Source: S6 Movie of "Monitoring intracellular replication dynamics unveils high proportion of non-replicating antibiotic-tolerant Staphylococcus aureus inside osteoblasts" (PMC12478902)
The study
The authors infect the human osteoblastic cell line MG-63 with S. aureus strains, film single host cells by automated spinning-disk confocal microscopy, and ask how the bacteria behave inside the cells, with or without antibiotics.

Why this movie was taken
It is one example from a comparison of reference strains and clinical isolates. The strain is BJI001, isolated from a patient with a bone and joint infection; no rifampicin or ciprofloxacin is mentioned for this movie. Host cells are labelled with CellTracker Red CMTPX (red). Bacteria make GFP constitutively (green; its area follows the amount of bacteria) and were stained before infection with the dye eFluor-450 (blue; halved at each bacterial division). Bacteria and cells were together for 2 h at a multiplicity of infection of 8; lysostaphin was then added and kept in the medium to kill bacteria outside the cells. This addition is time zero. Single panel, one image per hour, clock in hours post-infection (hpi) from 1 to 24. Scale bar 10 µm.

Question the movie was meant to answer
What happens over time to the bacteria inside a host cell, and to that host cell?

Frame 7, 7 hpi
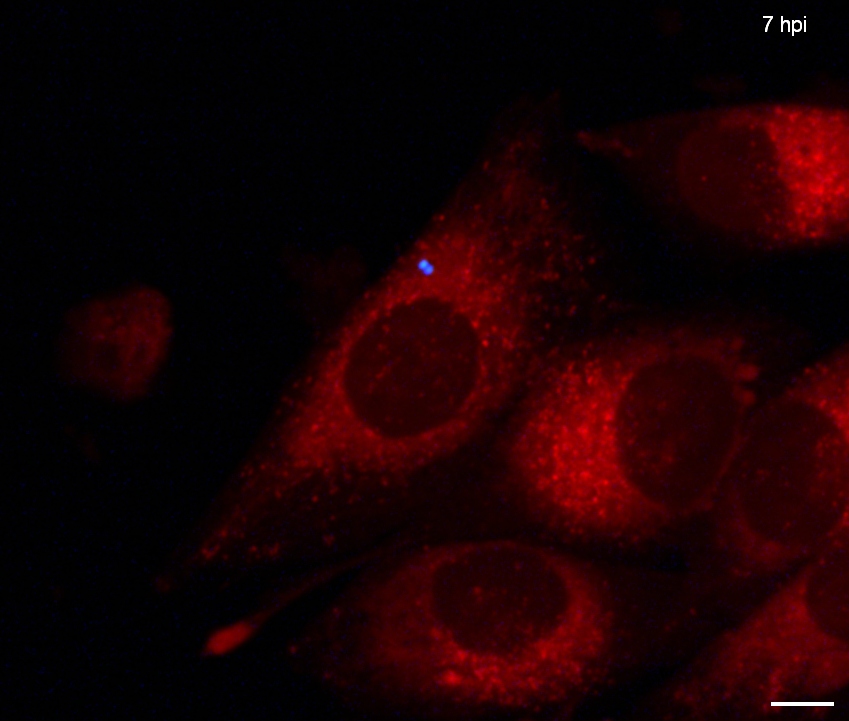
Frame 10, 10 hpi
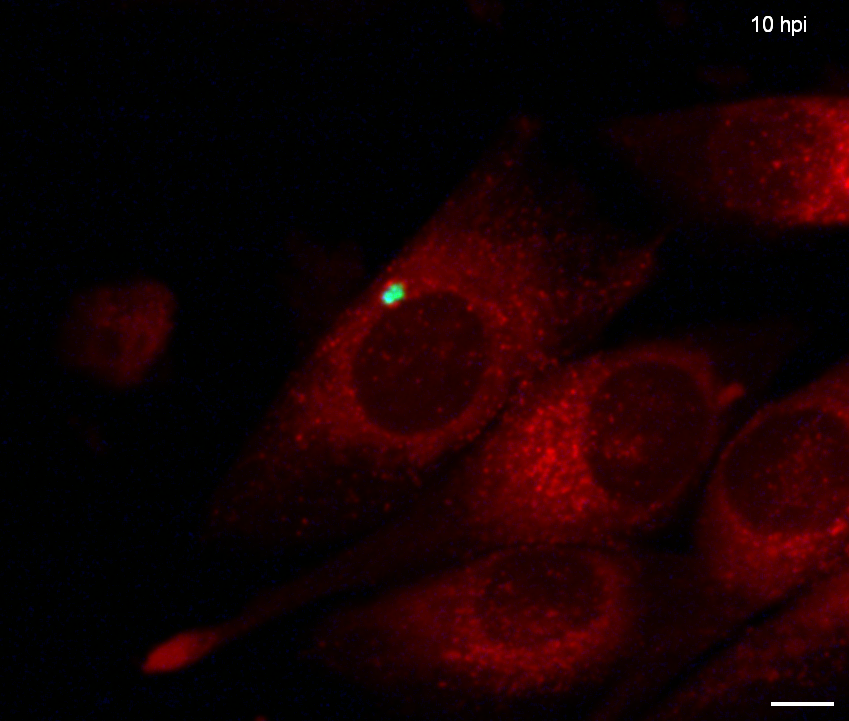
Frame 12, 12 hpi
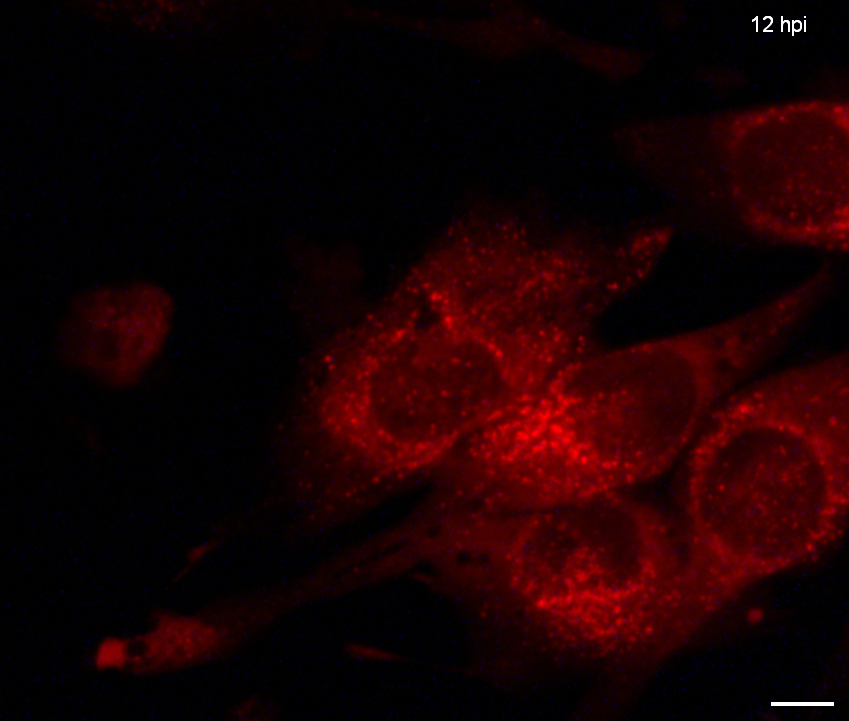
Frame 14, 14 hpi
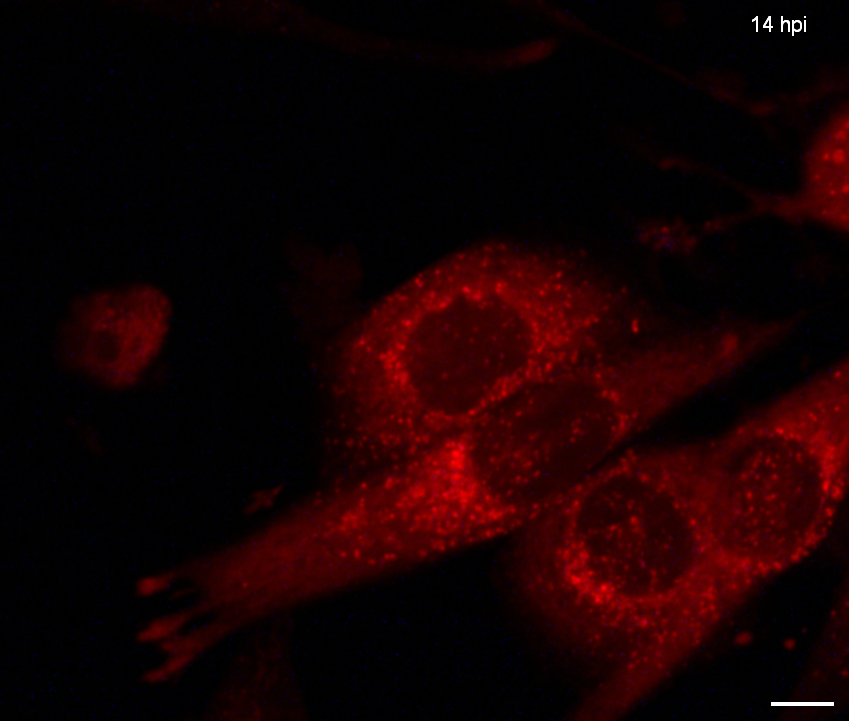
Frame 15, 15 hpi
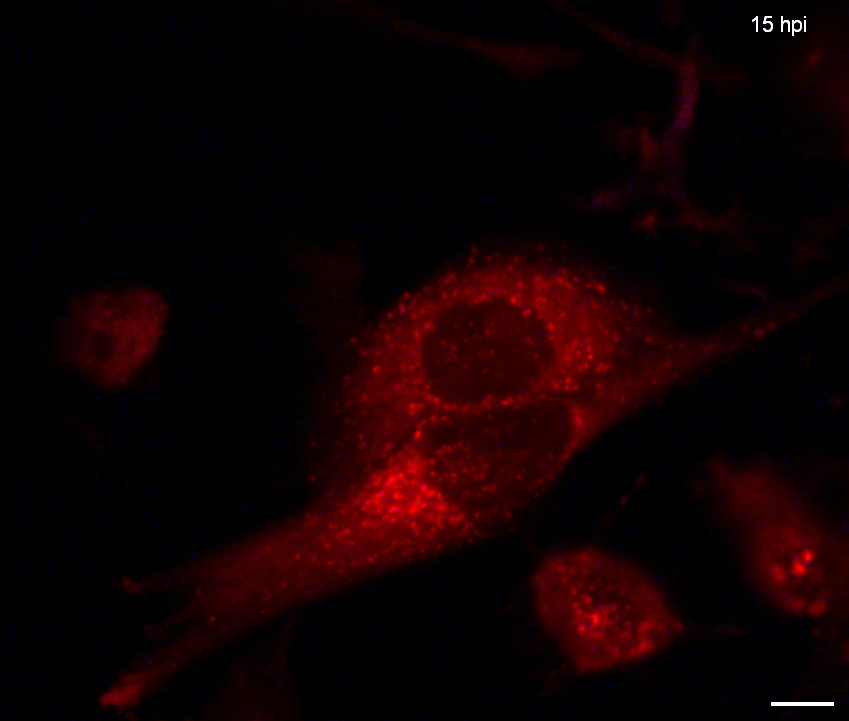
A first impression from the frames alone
A dozen or more dividing cocci vanish within one hour, their compartment collapses, and the host survives. Frames: at 11 hpi many GFP-positive cocci line a compartment of about 8 by 6 µm. At 12 hpi no GFP remains anywhere in the field, only a small irregular void is left, and by 13 hpi CellTracker-rich granules fill its place. The host keeps its nucleus and dye to 24 hpi. Knowledge: lysostaphin enters cells poorly, and growing intracellular S. aureus often precedes host death. Inference: loss of the whole group together with shrinkage of the compartment suggests one event acting on all of it. Candidates are a leaky or ruptured vacuole admitting lysostaphin, fusion with lysostaphin-loaded endosomes, lysosomal killing, or exocytosis into lysostaphin-containing medium. Growth itself may trigger the loss by swelling or permeabilising the vacuole, so that only non-growing cocci stay protected. If so, the assay could understate intracellular growth.

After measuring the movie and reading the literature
Growing staph vanish within an hour; host survives
In one filmed bone cell, a growing group of staphylococci disappears between two hourly pictures, its dark pocket shrinks away and the cell survives; the authors already named, defined and counted this as an "aborted" growth phase.

A patient isolate of S. aureus sits quietly in one osteoblast until about 8 hpi, then divides. GFP pixels rise to 233, 428 and 1091 at 9, 10 and 11 hpi and are zero in all 13 later frames. At 11 hpi nine or ten peaks are resolved, fewer than the "dozen or more" claimed, in an 8.3 x 5.6 µm group. An hour later no GFP remains in the field, and the dark void has shrunk from 28.5 to 8.5 µm²; by 13 hpi essentially none is measured. By eye, the host keeps its nucleus and dye to 24 hpi.

The channel was not lost: faint green from host cells is unchanged at 12 hpi, and red sharpness holds. Defocus cannot be formally excluded without a z-stack, but the empty frames and closing void argue against it. One measurement is awkward: summed blue dye fell about sevenfold from 10 to 11 hpi, which division alone should not do. Display clipping may explain this.

Recurrence is thin. One of five other movies, S4, has a group going from 516 GFP pixels to none in one hour, but its host was matched only by position. Several other fast groups end in host loss or arrest; two were not scored.

The paper reports this. It calls the pattern "aborted", shows this cell and trace in Fig 3A-B, and counts up to 41.5% of fast phases in BJI001, with a formal criterion. An endothelial study earlier described transient multiplication controlled by the host. The observation is not new.

The cause is untested. Lysostaphin is always present, such enzymes cross membranes poorly, and no movie opened lacks it. Host killing and expulsion into the medium remain open. A residual void at 12 hpi leans slightly towards killing inside. Growth alone is not sufficient, as one S5 group grew to a far larger load before its host was lost. The first reader's idea that growth exposes bacteria to the enzyme therefore cannot be judged, nor can its suggestion that the assay understates growth.

What remains is a weak lead about vacuole type. Of seven groups profiled, three lay in dark compartments; two vanished, and the third was still present at the end. In this cell GFP nearly filled the void, so a roomy vacuole is not supported by area. Blind scoring of vacuoles before outcome across the authors' BJI001 recordings, and a lysostaphin wash-out arm, would test it.

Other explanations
1. Expulsion into lysostaphin medium, about 25%: fits empty field, void collapse and host survival; against, residual perinuclear void at 12 hpi and no bacteria seen outside (they could have lysed or washed away within the hour). 2. Bacteria out of the focal plane, about 5-10%: cannot be excluded from single images; against, 13 of 13 empty frames, void closure, nucleus in focus. 3. GFP channel failure, <1%. 4. GFP bleaching or acid quenching with bacteria present, about 5%: signal was rising, and the void holding them goes. 5. Host death: rejected in this cell; contrast S5, host lost between 12 and 13 hpi. 6. Growth itself exposes bacteria while non-growing cocci stay protected: untested; 1 S5 group grew to at least 219 µm² before host loss, so growth alone is not sufficient.

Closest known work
Nearest: PMC12478902 (source, opened): same cell, same event, quantified; nothing is left as new in the observation, only the unexplained mechanism and the timing of void closure. PMC5515828 (opened at passages): USA300 in endothelial cells, time-lapse shows in some cells transient multiplication ultimately controlled by the host; same kind of outcome, different strain and cell; one-interval loss and void collapse not seen in passages read. PMC9781970 (opened at passages): hydrolases including lysostaphin; low inherent membrane crossing, TAT improves intracellular killing; no single-cell dynamics. PMC13654847 (opened at passages): clearance agents must be validated; host uptake effects not evaluated. Not opened: PMC7157818 (cell-penetrating enzymes) and PMC3399381 (S. aureus including HG001 in autophagosome-like vesicles).

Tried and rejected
Channel loss and defocus: not supported. Dim GFP hidden by scaling: 80x stretch shows no bacterium-like signal at 12-14 hpi; the same threshold finds the bacteria in 11 of 11 earlier frames. Host lysis: rejected by eye. A roomy vacuole as a measured precursor: weakened by the area comparison. eFluor loss as plain dilution: not supported by the summed signal. Lysostaphin as cause: not testable. Searches gave no paper describing this collapse by title or abstract.

